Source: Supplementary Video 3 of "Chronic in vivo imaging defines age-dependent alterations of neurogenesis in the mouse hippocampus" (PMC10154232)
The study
The authors genetically label neural stem cells in the dentate gyrus of living mice, image the same cells and their progeny through an implanted window for up to months, and compare young (2-month-old) with middle-aged (12-14-month-old) animals.

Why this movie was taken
It is an example of how the position of individual newborn granule cells was tracked. Gli1-CreERT2 mice carry a tdTomato reporter switched on by tamoxifen, which labels sparse stem cells and their descendants; a few pre-existing mature granule cells can also be labelled. Signal is shown in inverted grey, so labelled cells are dark. It is a single panel: two-photon z-stacks collapsed into maximum projections and aligned between sessions, so black margins shift. Coloured dots and lines are manual tracks, one colour per tracked cell. Printed labels run from d16 to d74 (days, probably after tamoxifen) in 48 frames; spacing may be uneven. Mice were under isoflurane during imaging. The age is not stated but is probably middle-aged. A scale bar is drawn; its length is not given.

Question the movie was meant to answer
Do newborn granule cells change position over time, and if so how far, how fast and along what paths?

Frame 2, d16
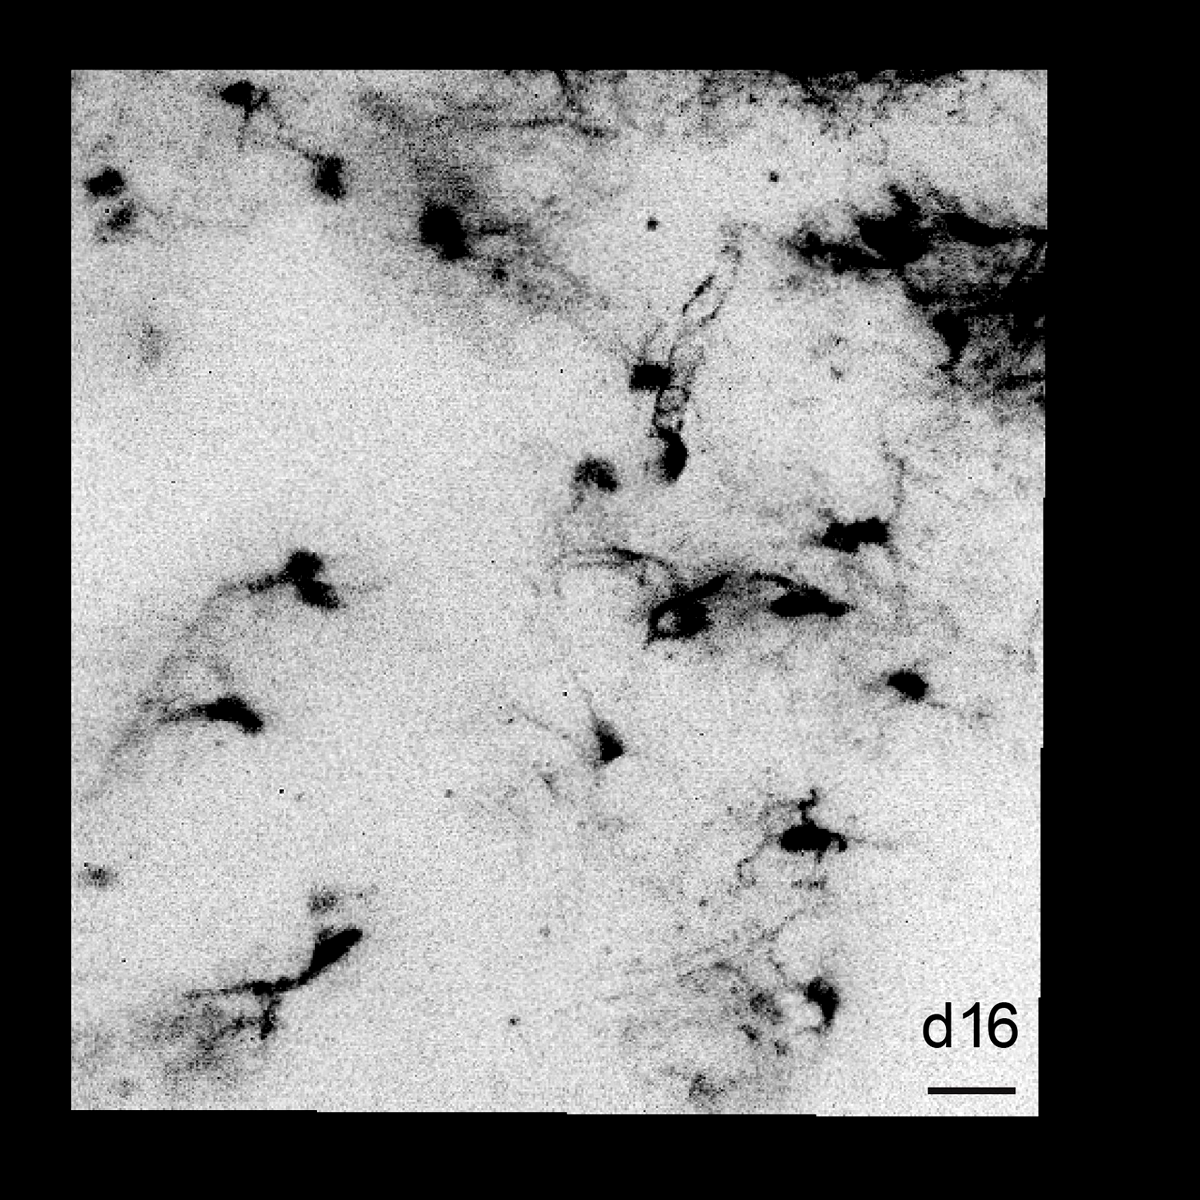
The dentate gyrus of this mouse is being followed for the fate of a few neural stem cells. Their somata sit in the subgranular zone, at the border of hilus and granule cell layer, and from other work they normally send a radial process through the granule layer into a fine tuft in the molecular layer. Activated stem cells produce proliferating progenitors, then neuroblasts, and finally granule cells that grow dendrites and wire in over weeks. Tamoxifen made Gli1-expressing cells and all their descendants tdTomato-positive, so any new soma nearby is probably progeny. The experiment asks whether those newborn neurons travel from their birthplace, and how far.

At d16 the labelled population is sparse and mostly scattered single cells. Several elongated somata taper into one thick process that frays into fine branches, as expected of radial stem cells. Two touching somata at the head of one such process may be a recent division, though overlap in the depth projection could mimic this. A cell with short, contorted processes is harder to classify; it could be an atypical stem cell, a progenitor or an astrocyte. No cell carries a track yet, and no migration can be judged from one session.

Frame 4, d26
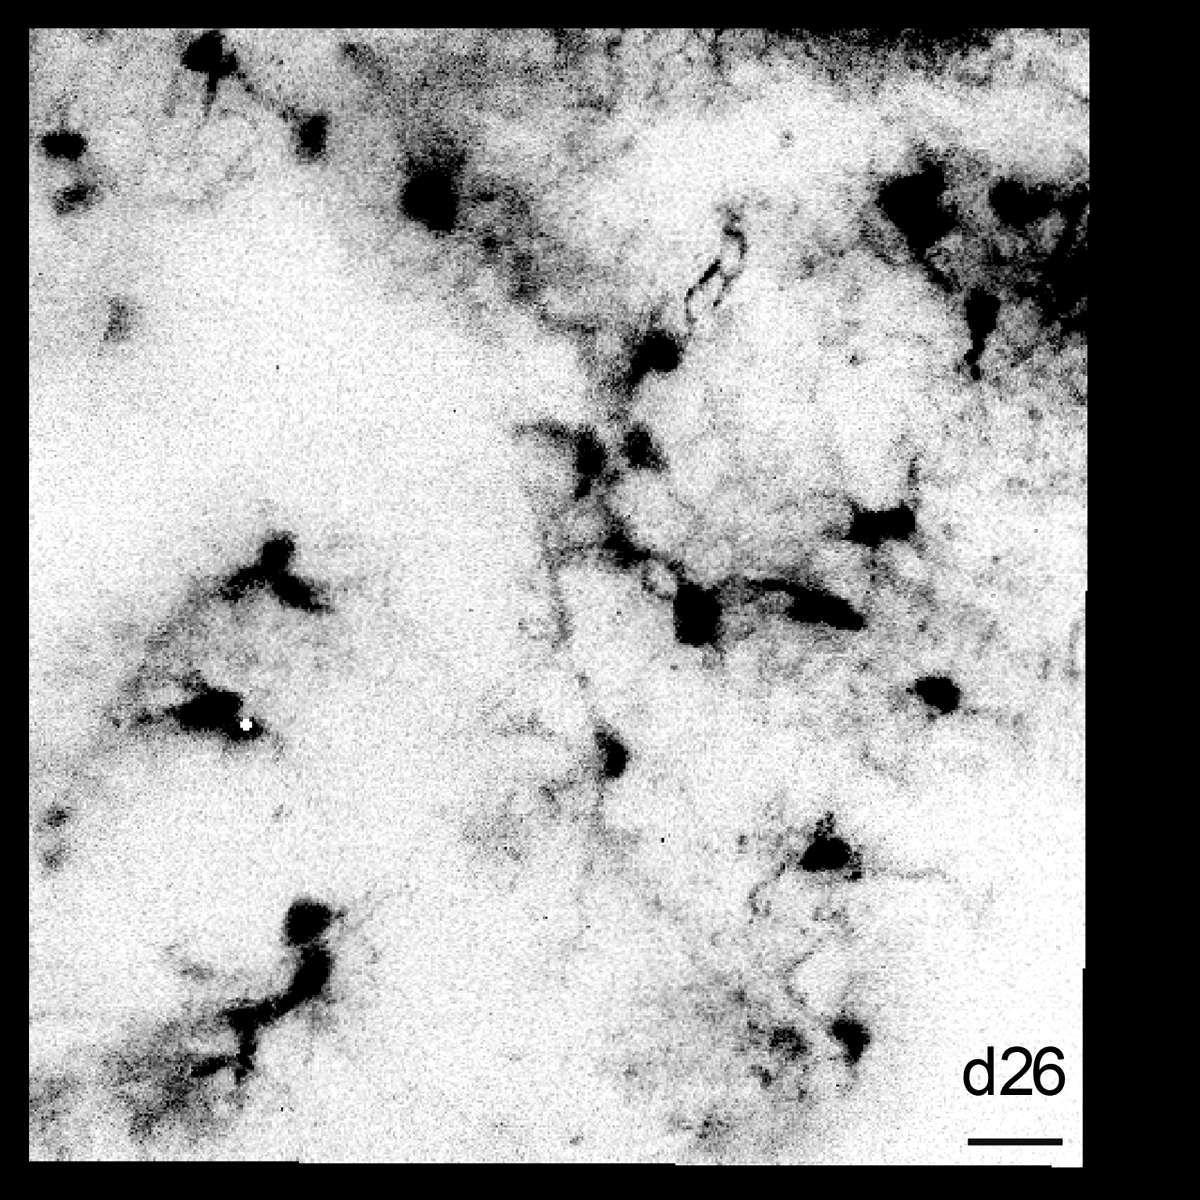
At least one stem cell lineage appears to have added a cell by d26. The radial cell beneath the touching pair had a single tapered soma at d16. By d23 a smaller soma sits against its rear, already with a fine process pointing away from the parent, and at d26 this soma receives the first tracking dot. The stem-like cell keeps its process, which fits a division that left the parent in place and put a progenitor or neuroblast beside it. The division itself fell between sessions, and shape alone cannot identify the daughter.

The soma above the lowest radial cell darkens steadily, but it was already faintly visible at d16. It may be accumulating tdTomato or lie at a better-sampled depth, so it need not be newly born.

The touching pair has stayed together for ten days, making chance overlap less convenient but not excluding it. Most other somata hold their relative positions. The exception is a central cluster of untracked cells, where a strong soma seen at d16 is gone by d23 and a compact one lies a little under half a bar from its place, perhaps a cell that moved. The outward shift of the whole field at d26 comes with a longer scale bar, so it is not migration.

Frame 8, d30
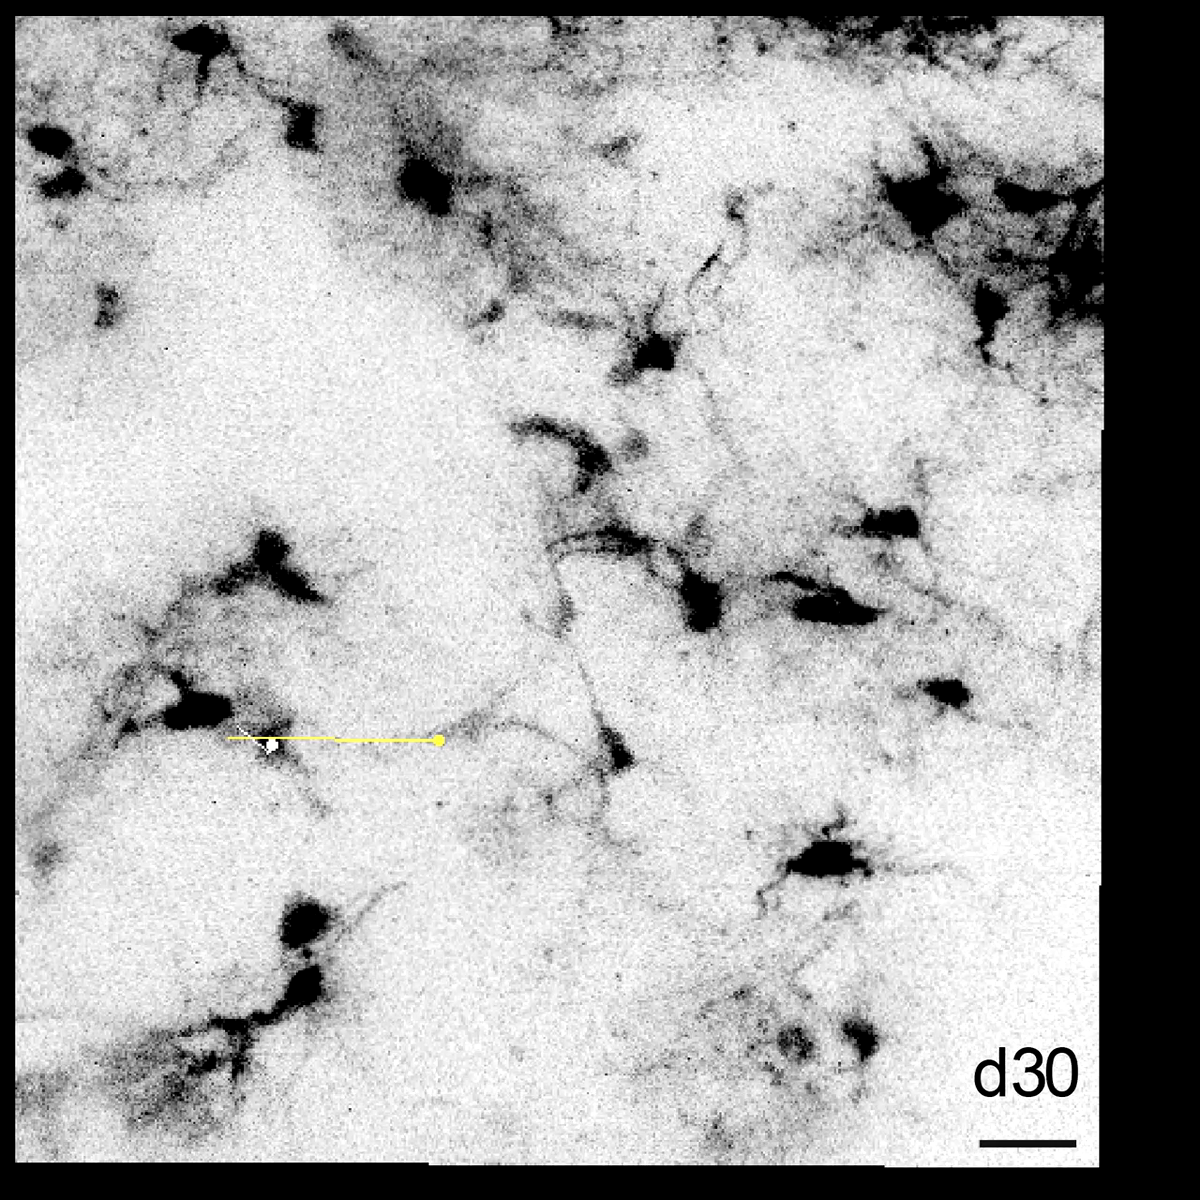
Newborn cells of the tracked lineage are now moving, and not in the same way. At d27 the small soma beside the parent has become two bodies: one at the old spot, and the first daughter about 8 µm farther out. Either two overlapping siblings parted or a progenitor divided; neither is seen directly. The daughter then holds almost still. By d30 its soma is smaller and fainter, and the thin process pointing away from the parent persists, which suits an immature neuroblast. The parent stays put with its process, strengthening the reading of a self-maintaining division.

A second track begins at d29 where the inner body lay. That body is distinct at d27 and d28 but mostly gone by d29, so a departure is plausible. By d30 the track ends about two scale bars (43 µm) away, roughly sideways to the parent's process. No clear soma marks the endpoint, and a neighbour's process already reached that region at d29, so the link is uncertain. In other work, neuroblasts move tangentially along the subgranular zone before entering the granule layer (PMC5840617).

In the central cluster an untracked soma has a thin process at d27. A tapered body lies along its course at d28, and the original soma fades by d29, as if another neuroblast had followed its leading process.

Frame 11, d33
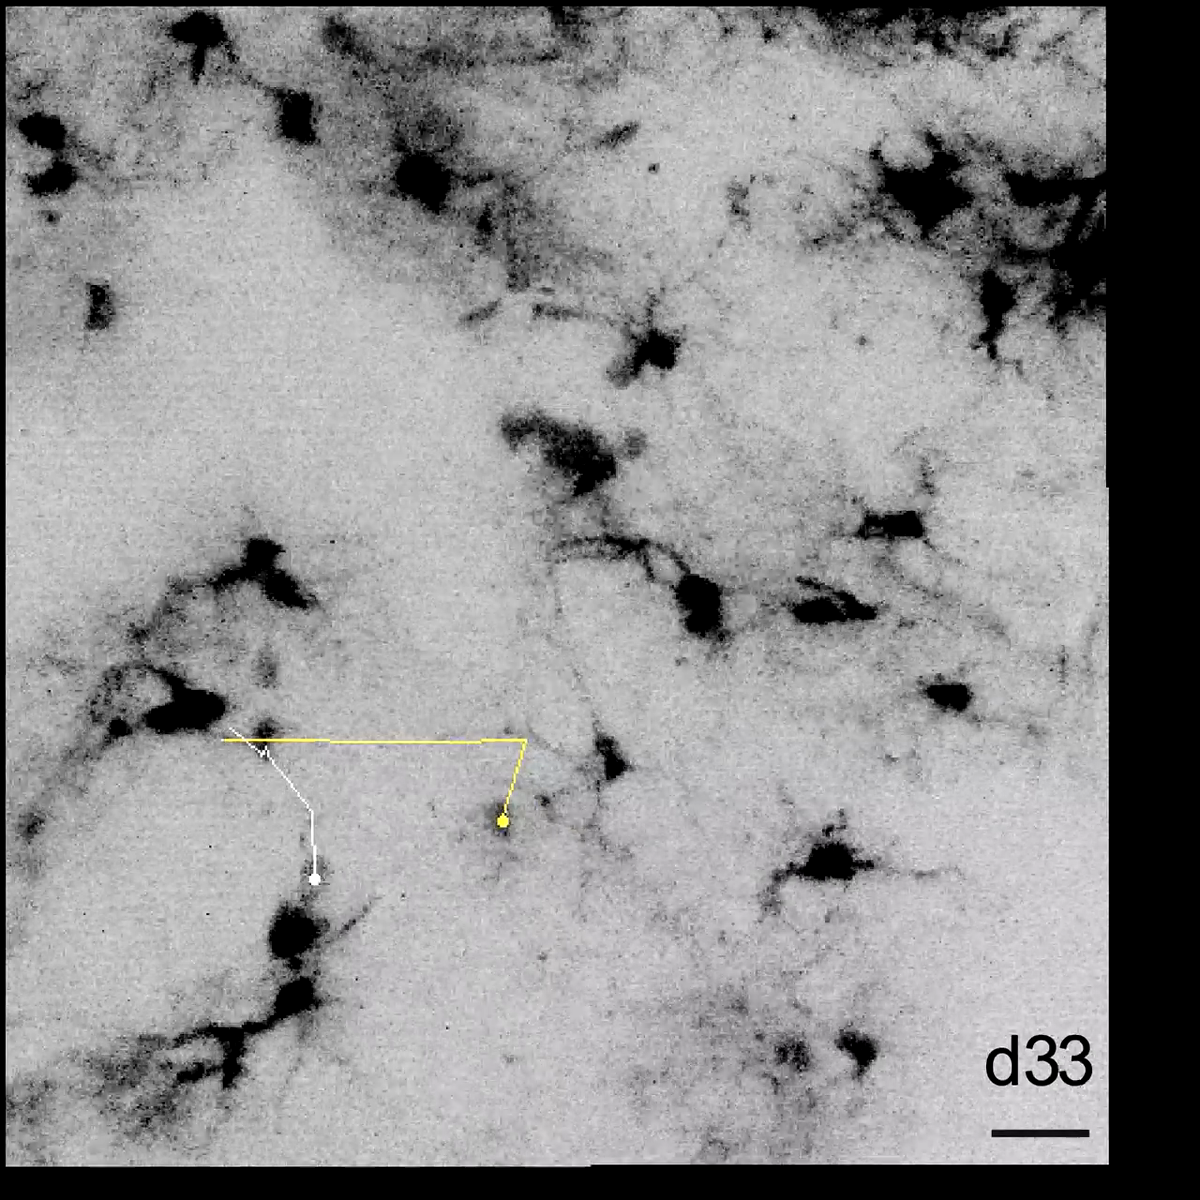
Both tracked newborn cells now move in bursts separated by pauses, while the parent stem cell keeps its soma and process in place. The first daughter holds until d31, then advances roughly three-quarters of a scale bar on each of the next two days. Its d32 position lies near the tip of the thin process it had already extended by d27, so this probably was a leading process that the soma followed. By d33 a faint, elongated soma lies under its marker, just short of the soma above the lowest radial cell.

The second cell travels almost a bar sideways by d31, turns sharply and covers a similar distance by d32, then stops. A faint process at d31 already points along the new heading, which strengthens the case for active migration, although diffuse signal was present near the endpoint at d30.

A small soma remains close to the first cell's old position at d33. A paler body has lain near there, beside the daughter, since d29, so an untracked sibling is more likely than a wrong cell-to-track match.

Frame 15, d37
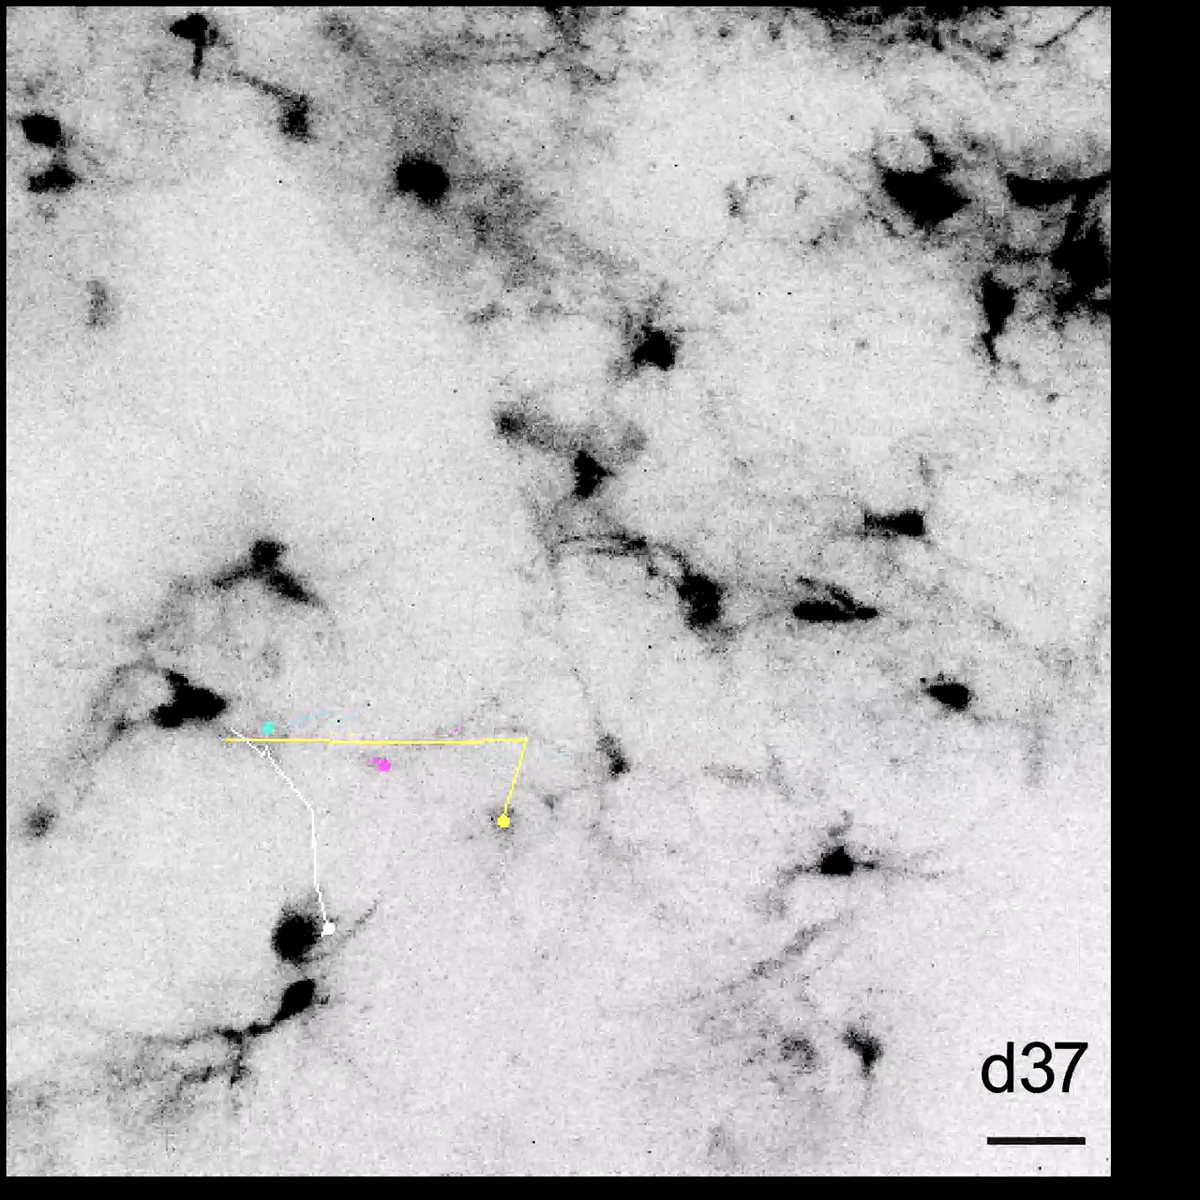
The newborn cells are settling while the same lineage seems to release more. The first daughter makes one more advance by d34, about half a scale bar, and then stays beside the soma above the lowest radial cell. The second has not moved since d32. Stopping after a few days of burst-like travel fits neuroblasts giving up migration to differentiate, but neither soma stands out well enough to show maturation, and the bright neighbour partly hides the first. The thin process beside them was already there at d27, before the daughter arrived, so it probably belongs to that neighbour.

The small soma left at the first daughter's old position persists and gets its own track at d37, which favours an untracked sibling over a tracking mistake. Another track begins at d36, nearly two bars from the parent, and shifts only slightly by d37; its origin was not captured, so its kinship is weaker. The parent stays in place, so repeated division is possible.

Processes of several untracked cells appear and fade within a day around fixed somata, probably from depth sampling rather than regrowth.

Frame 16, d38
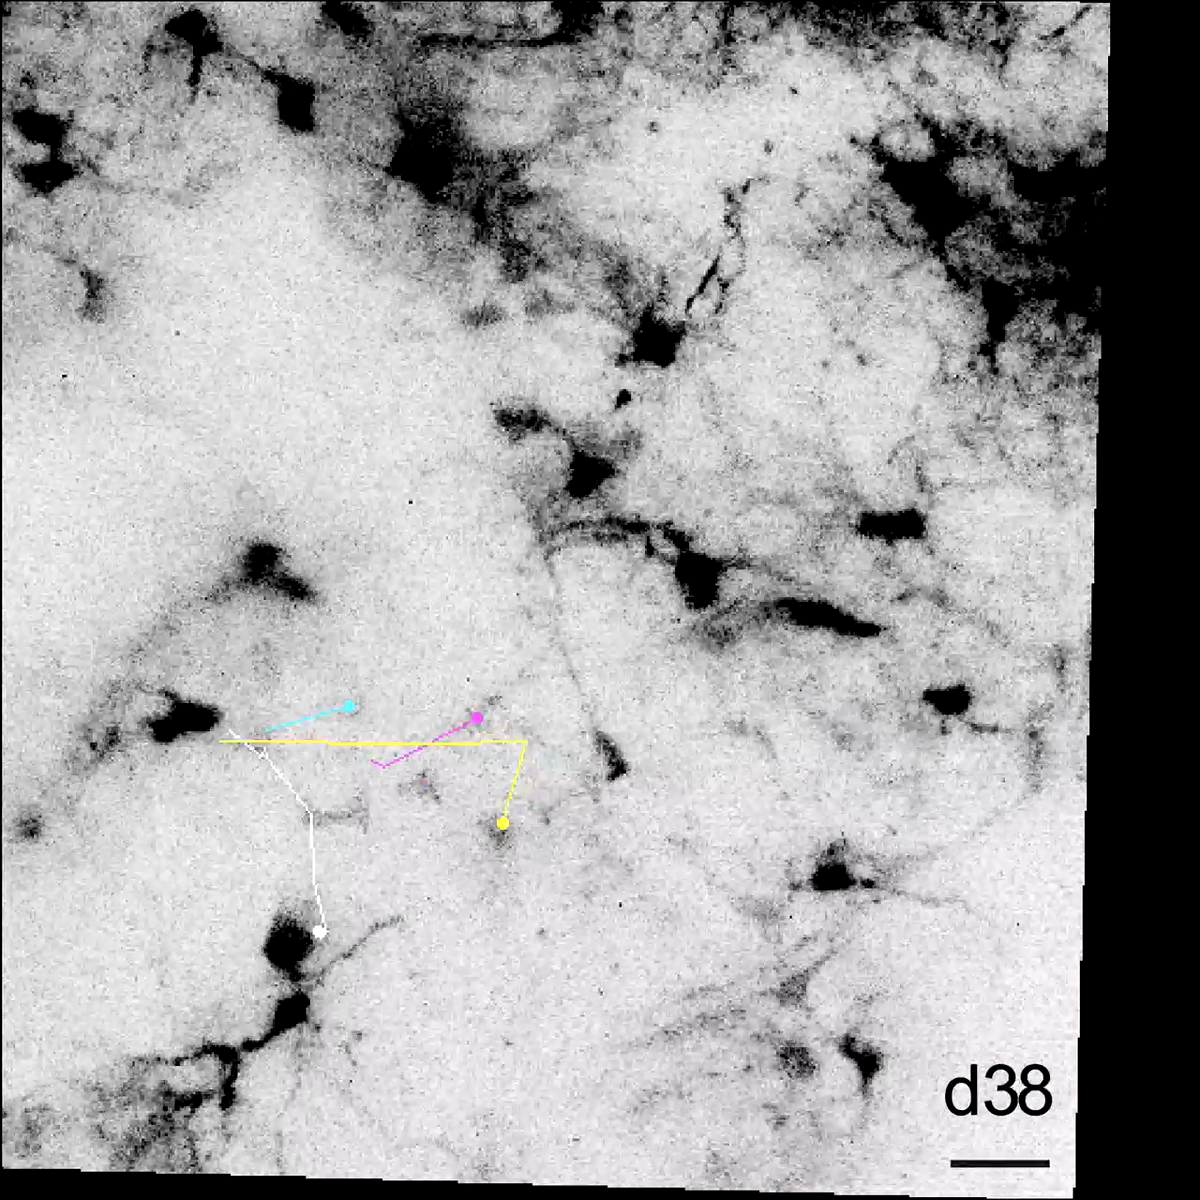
The later-born cells are now taking their turn to migrate while the earlier pair stays settled. The small soma left at the first daughter's old position moves a little under one scale bar, and the cell first tracked at d36 moves about one bar. Both travel away from the parent on similar headings, near the corridor the second cell used at first. The parent and the two settled cells hold position, so tissue shift cannot explain the movement. A shared heading could mean a common substrate, such as an unlabelled vessel, but could also arise by chance. Both somata are very faint at their endpoints, and other weak, untracked profiles lie nearby, so the matches remain uncertain.

The second cell's soma, faintly visible under its marker, has now been stationary for six days, which supports settling. Finer processes and an extra faint soma appear among untracked cells, more likely from better depth sampling than from overnight growth.

